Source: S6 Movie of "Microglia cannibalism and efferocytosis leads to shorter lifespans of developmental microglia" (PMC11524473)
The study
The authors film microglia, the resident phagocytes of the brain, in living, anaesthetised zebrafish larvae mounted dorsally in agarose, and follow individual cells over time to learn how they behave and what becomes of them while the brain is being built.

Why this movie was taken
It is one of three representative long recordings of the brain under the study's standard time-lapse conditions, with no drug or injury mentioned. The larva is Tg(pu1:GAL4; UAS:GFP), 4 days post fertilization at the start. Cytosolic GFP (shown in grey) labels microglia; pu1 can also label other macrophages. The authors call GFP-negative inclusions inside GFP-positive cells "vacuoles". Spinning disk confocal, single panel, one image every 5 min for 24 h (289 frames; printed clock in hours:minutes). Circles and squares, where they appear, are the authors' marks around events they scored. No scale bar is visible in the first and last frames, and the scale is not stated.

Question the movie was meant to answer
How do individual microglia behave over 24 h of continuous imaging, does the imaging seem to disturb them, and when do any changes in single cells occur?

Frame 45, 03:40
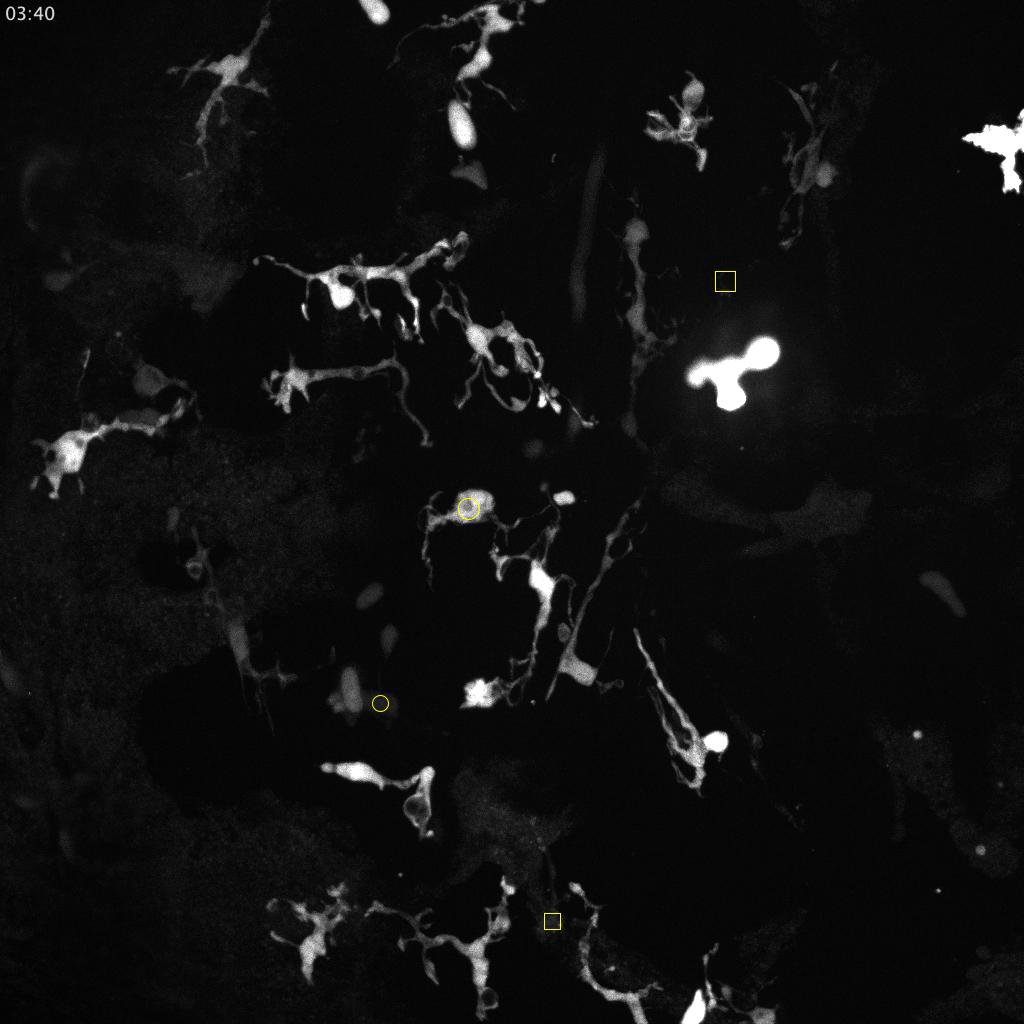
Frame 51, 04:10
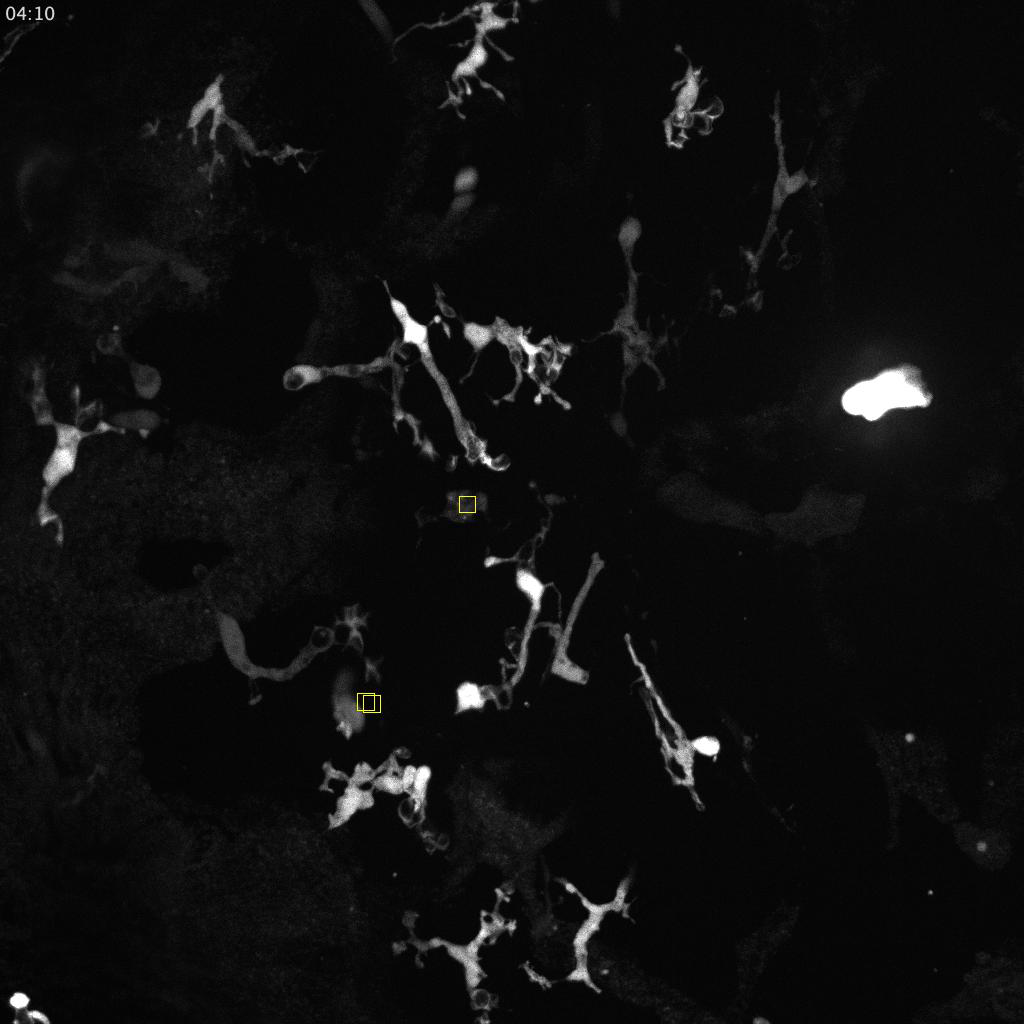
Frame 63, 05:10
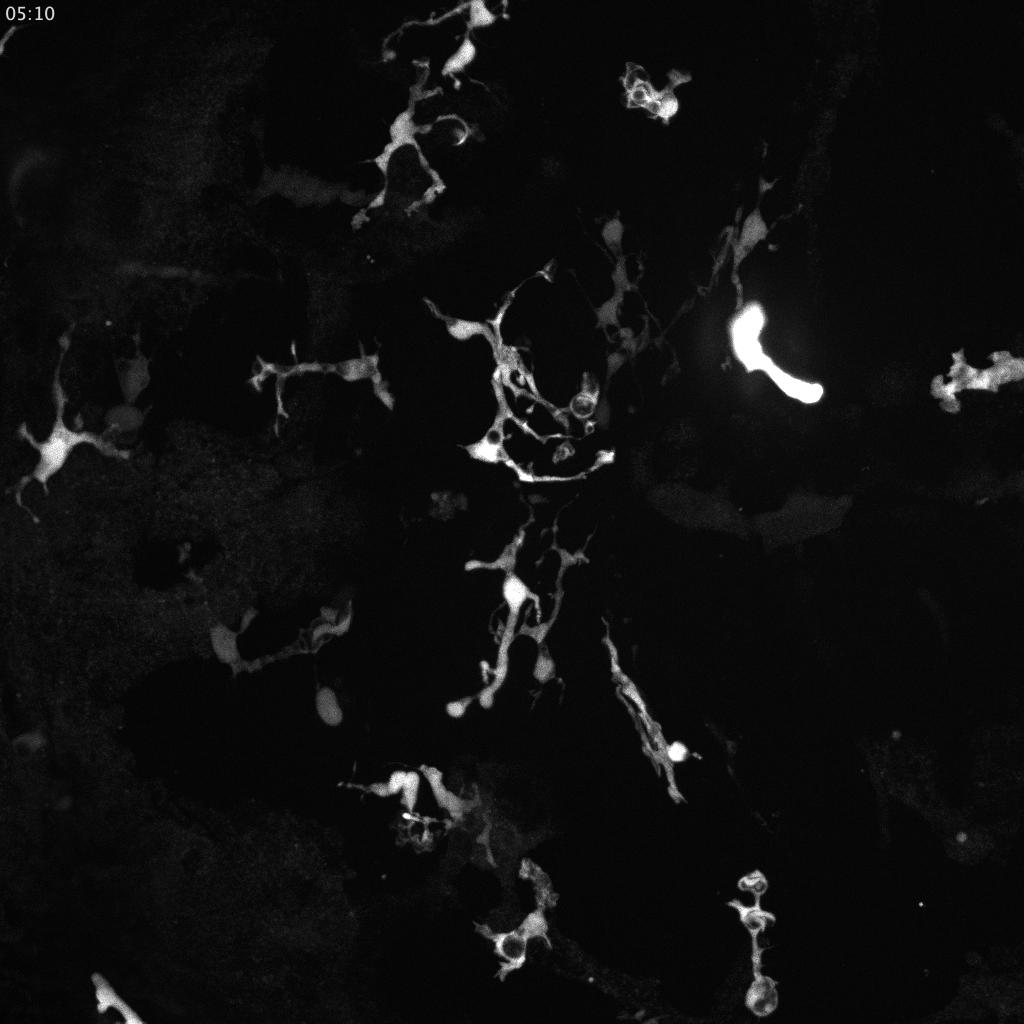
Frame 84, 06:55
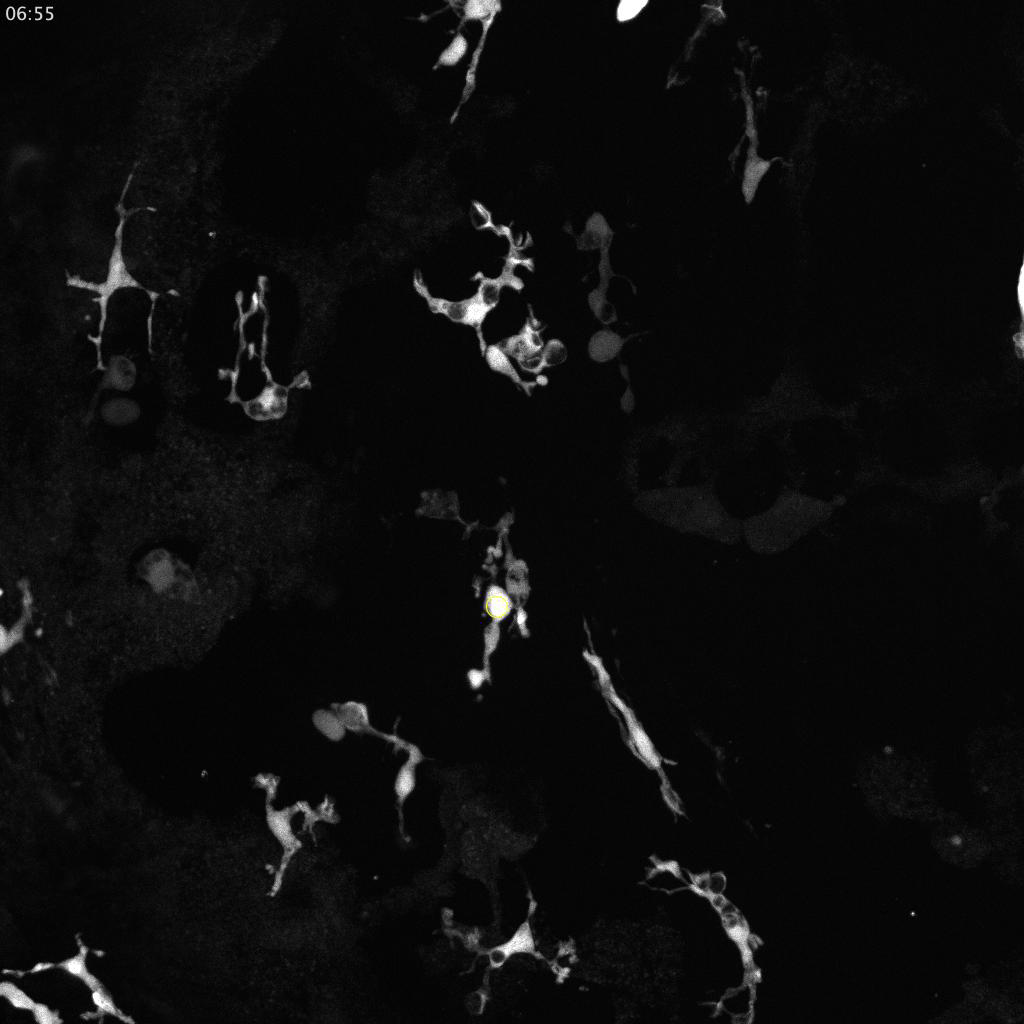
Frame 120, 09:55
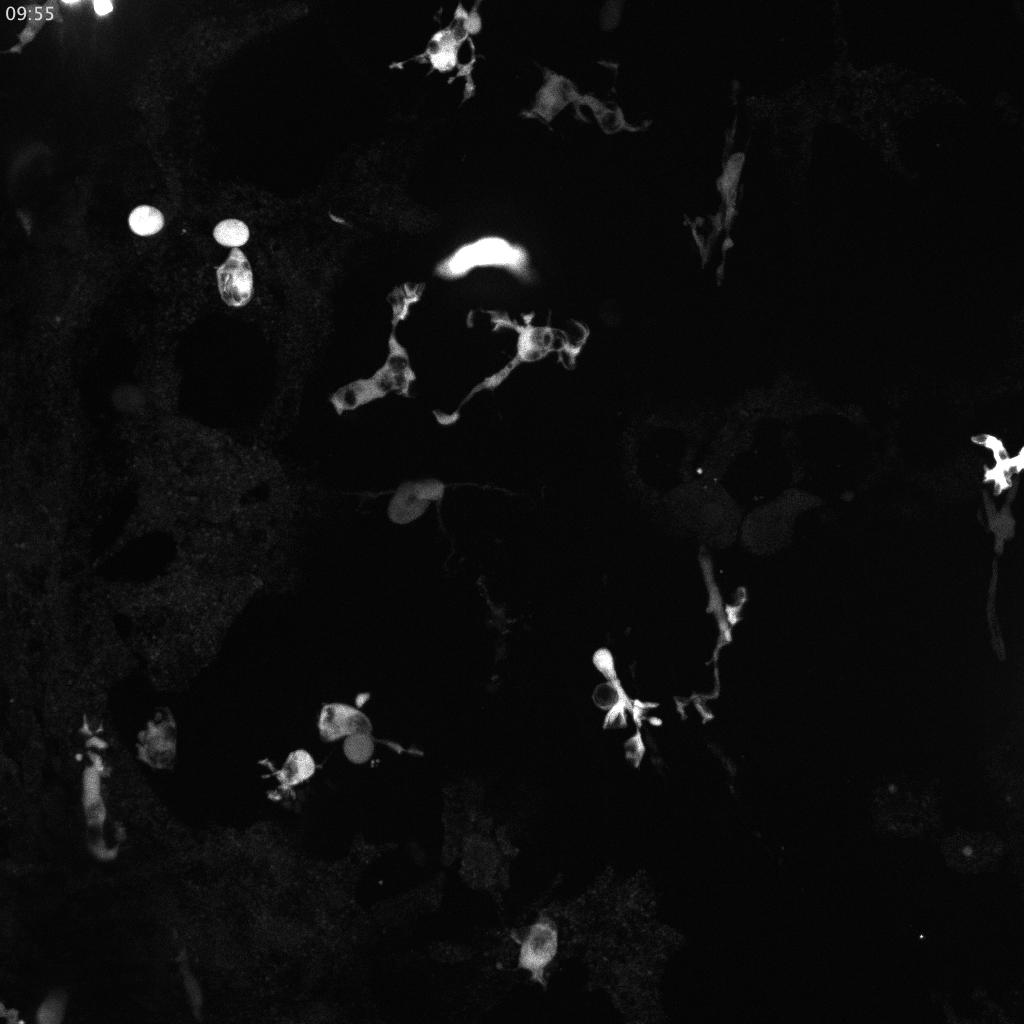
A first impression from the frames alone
A smooth GFP-positive body beside a death site stays for about 14 h with microglia docked on it for hours. A smooth, dim oval lies beside the circled cell at 03:25 and stays nearly fixed through 04:45, 06:10, 09:35, 13:50 and 17:30. A microglial process reaches it by 06:50, and a microglial body lies against it in most sampled frames from 07:30 to about 14:00, yet it remains visible with no evident digestion. It could be a sealed remnant of the dead cell, a live non-microglial cell arrested in a vessel, or a cell that the microglia repeatedly guards or fails to engulf. Prolonged docking without clearance is not explained in the notes.

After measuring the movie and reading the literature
Microglia cups a stalled, blood-cell-like body for hours
In a living fish brain, a brain immune cell stayed pressed against one smooth glowing cell, probably a blood cell that had stopped moving, for about eight hours and then left it whole; two similar bodies were touched for shorter times and also left whole, and a fourth vanished.

What cannot be tested comes first: there is no vessel, red-cell or membrane dye and no z-stack, so the identity of the body and the reason it was spared are inferred.

What is seen is firm for one body. In S6 a smooth oval is sharp by frame 36 and is followed to the end, with measured tracking from frame 57. A microglial process arrives at frame 82, reaches round two sides at frames 86-88, then opens as the body turns abruptly. A microglia stays against it until about frame 180: 85 of 97 frames show contact, usually over 20-45% of the rim. It leaves by frame 182 and the outline area is unchanged. This is about 8 h, n = 1.

The first reader's link to the death site fails: the oval is separate and sharp 15 frames before the circled cell is lost. Nor is it fixed, since it drifts about 89 px, some of it before docking.

Shorter contacts occur elsewhere. A second S6 oval is cupped for about 3 h and left whole; an S8 oval is held for about 50 min, moves toward the microglia and back, and is left whole. An S7 oval disappears after contact. So 3 of 4 contacted ovals followed were left whole, and only one contact was long. Two larger round bodies in S7 and S8, marked by the authors as deaths, were held and later wrapped or lost, so some smooth round bodies are dying microglia.

A stalled blood cell is the best reading. Similar streaks pass nearby just before the oval appears, similar ovals stop elsewhere in S6, and in S7 and S8 vessel loops filled with moving GFP-positive cells fade early. Against it, S6 shows no measured fall in passing cells, ovals differ two-fold in area, and stationary counts do not rise steadily.

Digestion is open. The body dims about eight-fold from late docking while two undocked ovals do not; late blur shows that sinking out of focus contributes.

All four main figures and the main text lack this behaviour; the paper describes debris vanishing rapidly when microglia arrive. The nearest opened paper reports aborted phagocytic cups on apoptotic neurons over minutes to 2 h. What is new is one much longer contact on a probable blood cell. The practical lesson is that smooth GFP-positive ovals in pu1 movies need a vessel or red-cell marker before being read as microglial debris.

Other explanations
1) Sealed remnant of the circled dead cell (about 7%): against, it is a separate sharp body 15 frames before that cell is lost. 2) A rounded dying microglia or another pu1-positive leucocyte (about 20%): for, Fig 1f shows death-fated microglia becoming smooth and round, and in S7 (frames 88-104) and S8 (frames 60-116) large round smooth bodies held by microglia carry the authors' own death marks and later vanish or are wrapped; against, the target has no processes or vacuoles and keeps its outline for at least 19 h. 3) Mere overlap in depth (about 25%): for, images are probably composites of z-stacks; against, body movement on contact in S6 and S8. 4) Several bodies passing through: unlikely after frame 57; frames 36-56 by eye only. 5) Slow degradation: dimming about eight-fold beginning during docking, absent from two undocked ovals, is evidence FOR it; unchanged area and late defocus are against. Not excluded, so 'undigested' is not claimed, only 'not engulfed in the frames seen'.

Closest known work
Nearest, opened by keyword: PMC9674339, zebrafish microglia abort about 40% of phagocytic cups, including cups released after a time; same: cup then release; differs: apoptotic neurons, minutes to 2 h. Left as new: one ~8 h contact on a stalled blood-like body. Also opened by keyword: PMC12904584, mouse microglia enwrap capillary sites with trapped Cryptococcus and are cited as drawn to blocked vessels; differs: fungus, ends in uptake. PMC12771552, adult zebrafish phagocytes take up injected red cells; differs: injected, adult, sections. PMC6234746, larval haemorrhage, macrophages engulf dying cells and leave. PMC3419171 not opened (abstract start): flow-driven vessel pruning in larval midbrain.

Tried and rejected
First tracker lost the body on contact; guided tracking used instead, still unreliable while masks merge. Full-resolution blob script returned nothing; half-resolution version gave passing-blob falls in S7 (8.2 to 1.5) and S8 (5.2 to 1.6) but none in S6, and no steady rise of stationary ovals, so accumulation and loss of flow in S6 are not claimed. Overall shift as proof of contact dropped, because ~22 px came before docking. Bleaching alone rejected for dimming (two bright controls), though these differ in depth and position. Remnant of the circled cell rejected on timing. A search for erythroid GFP in pu1 lines found nothing usable.

